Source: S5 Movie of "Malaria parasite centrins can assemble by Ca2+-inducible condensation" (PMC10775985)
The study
Centrins are small calcium-binding proteins found at centrosomes. The authors purify centrins of the malaria parasite Plasmodium falciparum and of other species, test in vitro how they respond to calcium, and also study parasite centrins in living blood-stage parasites.

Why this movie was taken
It is one of a set filming different purified centrins under the same conditions. There are no cells. The sample is human centrin 2 (HsCen2) with a 6His tag, made in E. coli, at 200 µM in 50 mM BisTris, pH 7.1, 37°C, in a well of a non-binding plate. Single panel, greyscale transmitted light, no fluorescent marker. Calcium chloride (to 2 mM) was added with the plate briefly off the microscope. The printed clock gives approximate time after calcium, 30 to 186 s, about 1 s per frame. The field is 50 x 50 µm. The caption also mentions EDTA (10 mM, removes calcium), but the first and last frames are labelled only by time after calcium, so an EDTA step is probably not shown.

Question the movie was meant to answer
What, if anything, can be seen in the human centrin 2 solution after calcium is added, and how does it change over time?

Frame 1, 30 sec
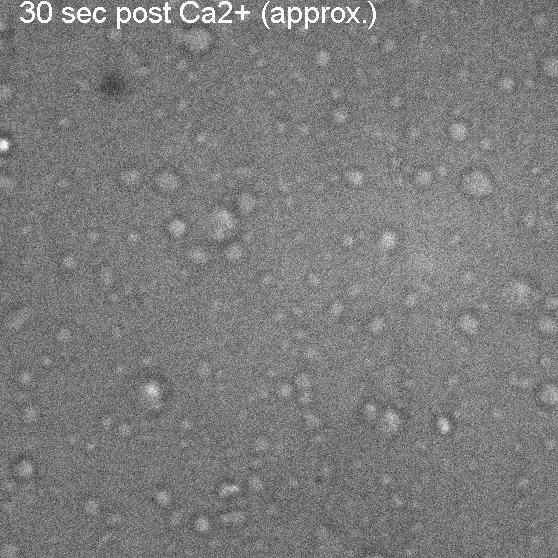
Human centrin 2 has apparently already separated into many small protein-rich bodies half a minute after calcium, probably droplets. Centrin 2 is a small protein with two lobes joined by a linker, each carrying a pair of EF-hands, plus a flexible, positively charged N-terminal tail. In other work only the two C-terminal EF-hands bind calcium appreciably, that lobe grips partner proteins through a hydrophobic pocket that is largely open even without calcium, and the tail is needed for calcium-induced self-assembly (PMC8622359). Here there are no partners, and 2 mM calcium is ten ions per protein, so the experiment asks whether centrin alone can assemble.

The bodies are mostly round and range from under 1 µm to about 2.5 µm, which favours liquid-like condensates rather than fibres, their contrast probably reflecting a higher refractive index than the surrounding solution. Several lie close together, and a few look elongated or paired, which could be droplets touching or merging, or small aggregates sticking. Blurred ones probably lie at other depths.

One frame cannot show whether they flow, fuse or settle. With no pre-calcium image, this movie alone cannot prove that calcium made them, and the His tag might contribute. Growth, rounding after contact and sinking to the well floor would support a liquid state.

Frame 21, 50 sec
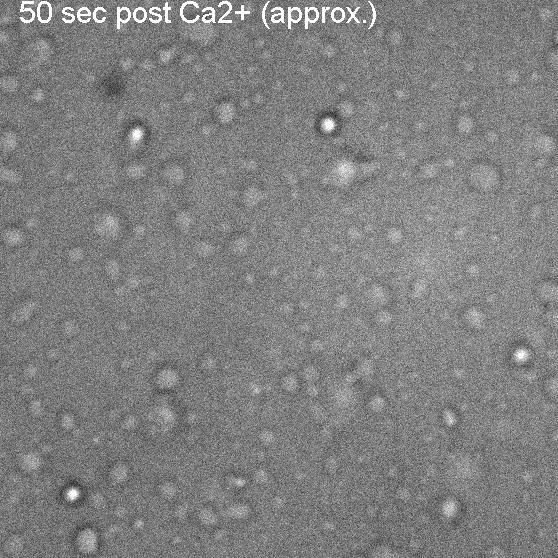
Centrin bodies are now raining out of solution and collecting on the well floor, as expected if they are denser than the surrounding solution. Most of those present at 30 s only share a slight common drift, so they are probably already attached. Newcomers appear as blurred patches or compact bright spots; several then stop and fade within seconds into broader, dimmer discs, including one near the upper left that arrived at about 33 s and another near the lower left edge.

That change probably reflects droplets landing and flattening as they wet the surface, which favours a deformable, liquid-like state, although passage through focus also changes brightness and apparent width. The added population need not mean new condensation, since bodies formed higher up are arriving.

No fusion is certain, but at upper left a sinking body that showed two lobes at 41 s and was still a broad, uneven patch at 48 s is one bright oval at 50 s, perhaps two droplets merging on the way down. Some elongated bodies near the bottom have not rounded in 20 s. They may be pinned to the surface, or more gel-like, so the liquid reading remains provisional.

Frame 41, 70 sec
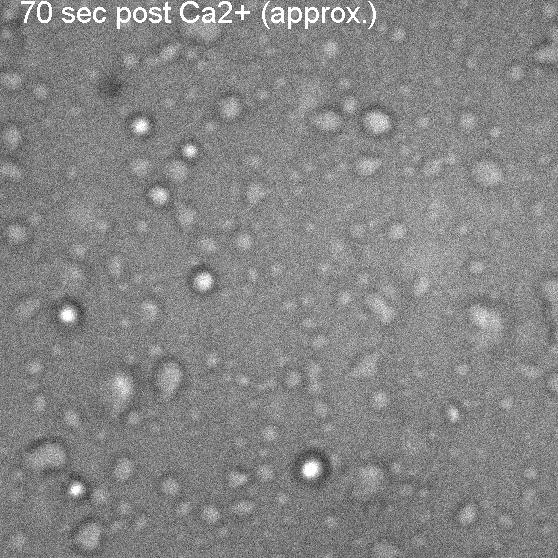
Centrin bodies now fuse, which strengthens the liquid-like reading. At lower left, a sinking droplet touched an attached disc at about 53 s, and by 57 s the pair had become one larger, round body. Surface tension probably drove that merger while protein flowed between them. Growth here therefore comes at least partly from coalescence, without requiring new condensation.

A second arrival nearer the left edge turned bright and compact at about 60 s, joined a resting disc by 63 s and was still a broad bean shape at 70 s. The first fused body has also become teardrop-shaped, perhaps by contacting a small neighbour. Adhesion to the floor probably competes with rounding, so an irregular outline alone does not mean a solid.

Rain from above continues, and near the top two landed bodies have broadened side by side without merging. Spreading is uneven, though: two compact bright bodies on the left, each about 1 µm across, have barely changed in 20 s, perhaps because they wet the surface poorly. The upper of the two came down as a lobed body and was round by 51 s, so it is probably liquid as well.

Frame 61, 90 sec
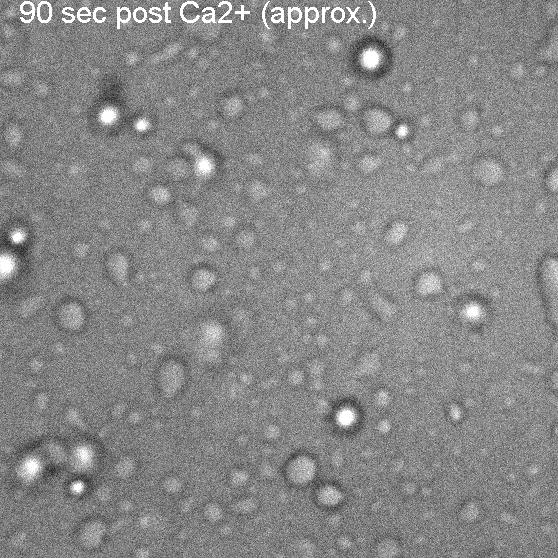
Centrin droplets keep settling, and they now appear to merge while still suspended. Near the top, two sinking bodies met at about 78 s and by 80 s were probably one larger, round droplet, still drifting at 90 s. Off the floor, surface tension can round a merged droplet unopposed. By contrast, a droplet that landed on a small floor body at left by 80 s became a teardrop and has kept that shape, consistent with surface pinning.

Landing itself takes only seconds: the bright body at bottom centre lost more than half its brightness between 72 and 77 s while its outline widened only from about 1.9 to 2.1 µm, so the fading probably marks a bead flattening into a shallower dome rather than a large spread. At the right edge, an arrival joined a resting body between 83 and 87 s, leaving a large elongated one.

Contact in projection is not always fusion: at upper left a droplet passed over an attached disc and left it intact, presumably at another height. Two compact bodies on the left remain unspread after 40 s, so wetting, or perhaps material state, varies.

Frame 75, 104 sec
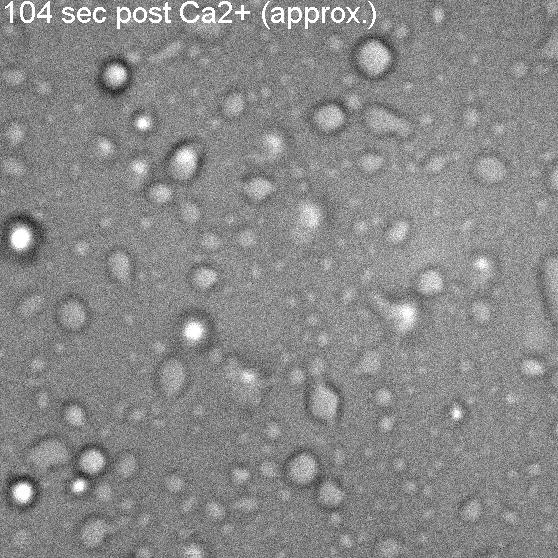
Centrin droplets are now growing mostly by arrival and coalescence, and how quickly a merged body rounds depends on its contact with the floor. At the left edge, a drifting droplet reached a compact, unspread body by 97 s and the two were one round droplet by 99 s. Compactness there thus probably reflects poor wetting rather than a solid state.

At upper left, the droplet that had passed over a floor disc settled between its neighbours and had apparently swallowed one of them by 93 s and another by about 96 s. It left one large oval with a bright spot on it, which may be a further droplet resting on top.

Near the top, an arrival joined a spread disc between 95 and 97 s, leaving a larger, nearly round one. Its neighbour took in a small bright body by about 95 s but is still teardrop-shaped, probably pinned. The droplet below centre landed round by 95 s, then became angular at 102 to 104 s, perhaps pulled by small attached bodies it touched.

The large droplet at top widened from about 2.1 to 2.6 µm between 90 and 97 s. Fresh blurred arrivals show the suspended supply is not yet exhausted.

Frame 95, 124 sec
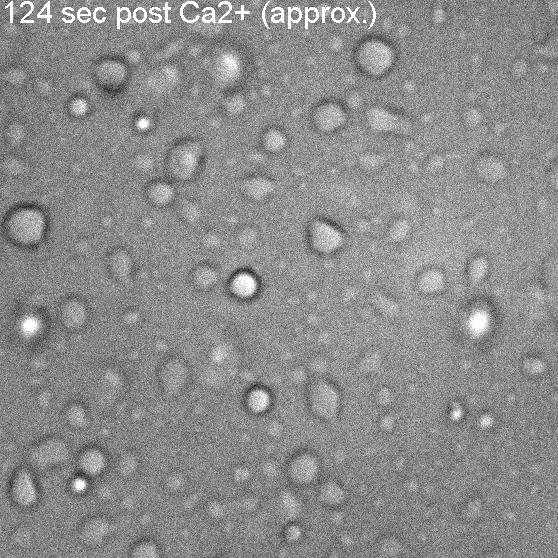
Centrin droplets keep landing, and spreading now shows how floor contact shapes them. The poorly wetting droplet at the left edge sat still and compact until 105 s, then slid about 1 µm and widened from about 2.3 to 2.9 µm by 114 s, so its earlier compactness did not mean a solid state. The centre droplet stayed round and compact to 117 s, then was a broad, angular disc by 121 s, probably because its advancing edge caught on small attached bodies. A compact droplet at lower left instead spread into a teardrop.

The angular droplet below centre, by contrast, has not relaxed: since 104 s it has stayed an elongated, slightly pointed body about two thirds as wide as long, as expected if its edge is pinned to the floor. At upper left, a small arrival probably joined a disc by 111 s, leaving it larger and round.

Another droplet drifted past two floor bodies without joining either, so it is still suspended. Many floor bodies dim together after 117 s, probably a slight focus change rather than dissolution, and this makes the centre droplet's landing look more sudden than it was. A few tiny compact bodies remain unspread, and new blurred arrivals show the rain continues.

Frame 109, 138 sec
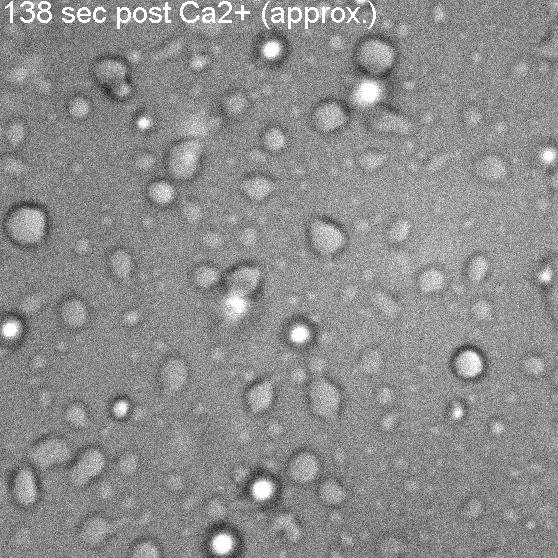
Centrin droplets are still being supplied from above, and this interval shows that even a long-unspread body is liquid. At lower left, the compact droplet about 1 µm across that had sat unspread since 44 s touched a landed disc at 126 s, flattened as it did so and had joined it by 129 s. Its long compactness therefore reflected poor wetting, not a solid state. Yet the pair is still oblong at 138 s, about half as wide as long, whereas the earlier merger at the left edge rounded within about 2 s. Pinning of the contact line probably explains the difference; slower internal flow as the condensate ages is possible but cannot be separated here.

Spreading also breaks the round outline: the centre-left droplet became an angular disc by 129 s, and the compact one below it is now diamond-shaped. The drifting droplet at right stopped by about 133 s and then widened, probably on landing.

The lower-left teardrop looks blunter. At upper left, a small arrival has met a disc's edge without clearly fusing. Two tiny compact bodies remain unspread; the one at upper left matches the fused droplet in size and brightness, so it probably also just wets poorly.

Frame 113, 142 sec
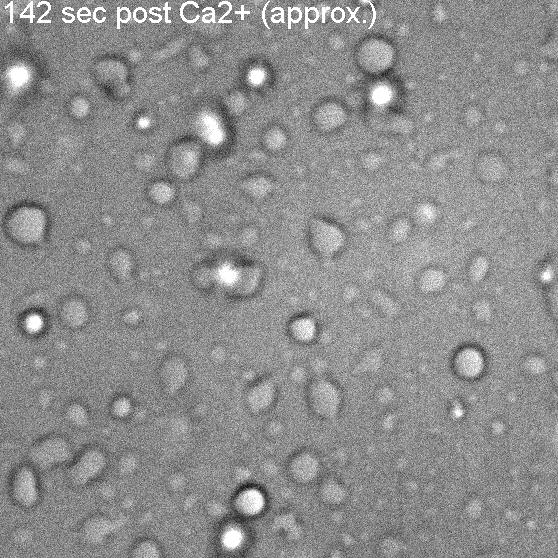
Centrin droplets are still landing, and suspended ones now wander in different directions over about 1 to 3 µm in 4 s. That spread probably reflects thermal motion, perhaps with local currents, and helps bring droplets together. Near the centre, a bright droplet moved into the gap between two floor bodies by 142 s, and the three now share an almost continuous outline. It may be starting to bridge them, but it is still compact and bright, so it could simply lie above them.

At upper left, a blurred arrival sharpened into a bright two-lobed body, probably two suspended droplets in contact or merging. It has moved clear of the disc it overlapped, which remains separate.

The droplets at centre and bottom dimmed and broadened within about 2 to 3 s, matching earlier landings. The small arrival at the upper-left disc's edge is less distinct and may be joining it. The oblong lower-left pair is unchanged, consistent with pinning, and the two tiny compact bodies remain unspread.

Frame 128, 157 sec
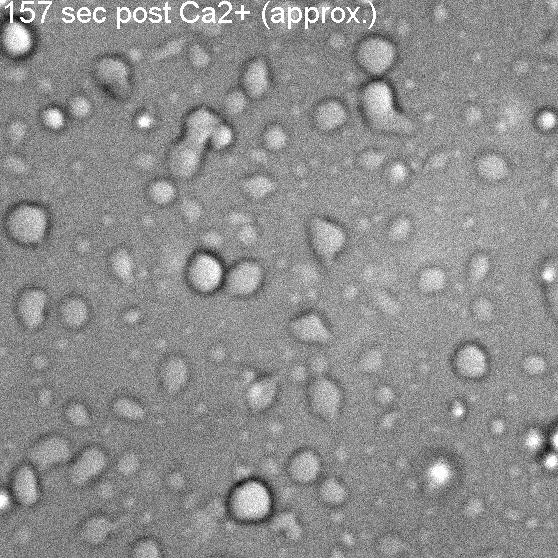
Centrin droplets remain fluid enough to fuse about two and a half minutes after calcium, and floor contact still probably decides whether they round. At the bottom, two droplets touched at about 144 s, were one body by 147 s and nearly round by 150 s. At upper left, the two-lobed arrival separated into two droplets that landed side by side; by 154 s the larger had joined the neighbouring disc through a neck. The neck has widened, but the pair is still elongated, and the smaller droplet now rests against its side. Near the top right, a landing droplet spread into a flat floor body, making a boot shape, yet left the large disc beside it intact.

Near the centre, the droplet that had moved into the gap did not bridge its two neighbours. It apparently absorbed only the left one by 147 s and rounded, while the right stays distinct despite close contact.

New arrivals at lower right show that supply continues, and the two tiny compact bodies remain unspread.

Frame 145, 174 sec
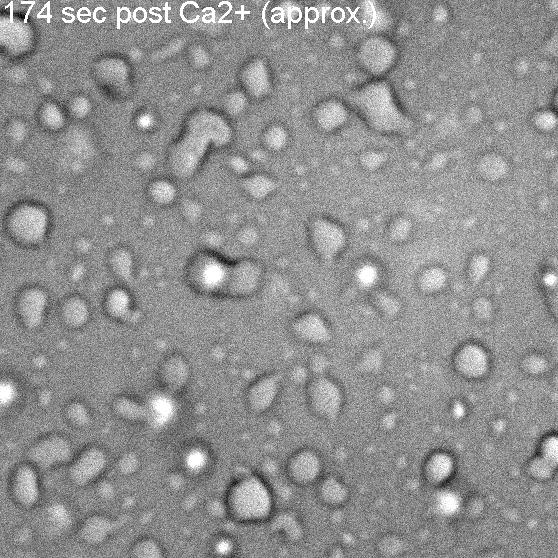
Centrin droplets on the floor are now fusing as they spread into one another, but surface contact keeps the merged bodies from rounding. Near the centre, the two neighbours that had stayed distinct since 147 s formed a neck by about 160 s and were one dumbbell by 163 s. The delay probably reflects a thin layer of solution between them, closed as the left droplet widened. The pair is still two-lobed at 174 s; the bright spot on it is probably another droplet above or landing.

At upper left, the elongated pair absorbed its small neighbour by about 160 s and became a hook that has hardly changed since. The boot-shaped body near the top right has stretched an arm toward a nearby disc without clearly merging, and the large droplet at the bottom has become angular. Irregular outlines thus record where liquid wetted and caught, although gradual stiffening is not excluded.

Fresh droplets still arrive and flatten; the two tiny compact bodies have not.

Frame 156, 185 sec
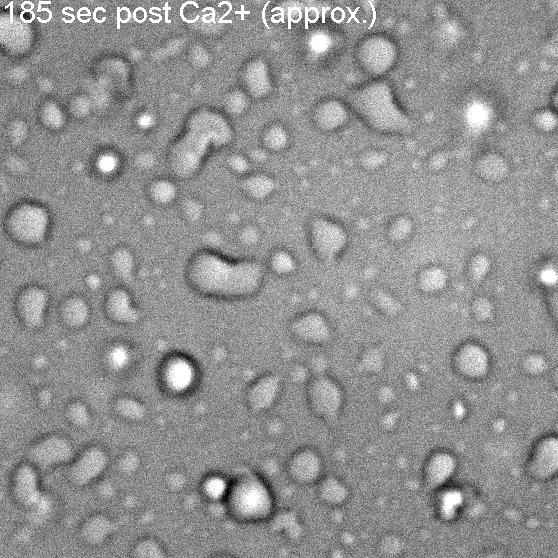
Centrin droplets still behave as a liquid three minutes after calcium. The bright spot on the central dumbbell was probably a landing droplet: it faded into the left lobe between about 178 and 183 s, and the merged body is now a bean with a much fuller waist. Added material probably helped fill the neck, while floor contact still prevents full rounding. A similar bright spot appeared on the large droplet at the bottom by 177 s and has not faded, so that droplet is either above it or not yet merged.

Other contacts differ. At the right edge, two touching bodies became one smooth oval. At lower left, a floor disc faded as a bright droplet moved over its position; it was probably absorbed, but could be hidden. At the bottom, a newcomer rests against the large droplet without fusing.

At upper left, a droplet that came in as a blurred patch brightened at 182 to 183 s, moved along a disc's edge and is faint again at 185 s. It is probably suspended and moving through focus, not landed. The two tiny compact bodies remain unspread. New arrivals show settling is unfinished; with no untreated or EDTA frames here, calcium dependence must be shown elsewhere.

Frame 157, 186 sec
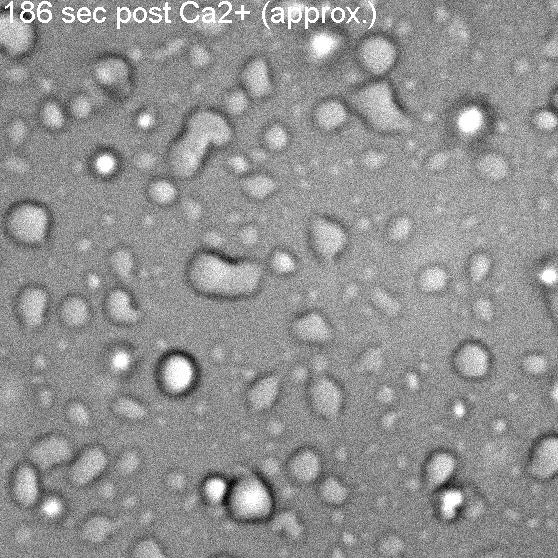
Centrin droplets on the floor hold their shapes over this last second while suspended ones keep moving, so the system is still coarsening when the movie ends. At lower left, a blurred patch that seemed joined to an oblong floor body has moved nearly 1 µm away as a compact bright droplet, leaving that body with a clean edge. The contact was probably only overlap at different heights. Near the top right, a droplet shifted about 0.5 µm and sharpened, probably through thermal motion and sinking.

At upper left, the faint patch has vanished and the disc beside it is brighter. The droplet may have moved over or into the disc; one frame cannot say which.

The central bean is unchanged, and the newcomer at the bottom still rests unfused against its large neighbour. Overall, human centrin 2 behaves here as a largely liquid condensate that settles, wets and fuses, with no visible dissolution.

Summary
Purified human centrin 2 behaves here as a largely liquid, protein-rich condensate. In other work its calcium-induced self-assembly needs the N-terminal tail, and only the two C-terminal EF-hands bind calcium appreciably (PMC8622359); with no partner protein present, centrin probably binds to itself. Many small bodies already exist at 30 s. From then on, droplets sink, land and usually dim and widen within seconds, as expected of dense liquid that wets the floor. Two sinking droplets at upper left had probably merged by 51 s, and fusion is clear by 57 s. Bodies grow at least partly by arrival and coalescence: their number in view stays near 220 to 260 while the area they cover rises from about 6 to 16% (contrast also rises). Continued condensation need not be invoked and cannot be measured.

Droplets that probably have little floor hold round quickly: a left-edge pair within about 2 s (97 to 99 s), a bottom pair by 150 s. Spread droplets catch on the surface and keep oblong, hooked or angular outlines. The two central bodies necked at about 160 s, were a dumbbell by 163 s and remain a bean at 186 s. Droplets still arrive at the end, and no general dissolution is visible.

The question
After calcium, the human centrin 2 solution contains micrometre-sized droplets that settle, wet the floor, fuse and coarsen over two and a half minutes. The movie answers this part clearly: 30 s shows mostly small bodies, 90 s bright arrivals among spread discs, and 138 to 186 s larger merged bodies, including the central pair separate at 157 s and joined at 186 s.

It answers only partly whether calcium is responsible. Recording starts after droplets have formed, and there is no untreated sample or visible EDTA step, so neither onset nor reversibility is shown. In companion movies two parasite centrins show fewer bodies at 30 s and accumulate them later, but PfCen3 spheres persist 30 to 60 s after EDTA, so reversibility cannot be assumed. The His tag's contribution is also untested. Fusion supports liquidity, but internal mobility was not measured.

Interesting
Small floor droplets persist beside much larger ones: of 152 followed from about 100 to 184 s, only nine were lost from view, and the typical one did not shrink. Protein may exchange slowly through the dilute phase, so growth by ripening is weak compared with coalescence. I am fairly sure of the persistence, but not of the cause, since pinning also slows shrinkage and the time is short. Measure droplet areas over hours, and recovery of labelled centrin after bleaching whole droplets.

Merged floor bodies keep irregular shapes while others round in seconds. Pinning is likely, but gradual gelation is possible. Compare stronger passivation or suspended droplets, and time fusion between optically trapped droplets of different ages.

Compact bodies about 1 µm across can stay unspread for a minute or more and still be liquid: one at lower left sat unchanged from 44 s, then flattened into a disc at 126 to 129 s. The similar one at upper left rounded from a lobed arrival and is probably liquid too. The oval one on the right, present since 30 s, is the better candidate for a solid centrin aggregate or contaminant, but I am not sure. Label centrin, bleach within each body, add EDTA, and repeat after centrifuging the protein stock.

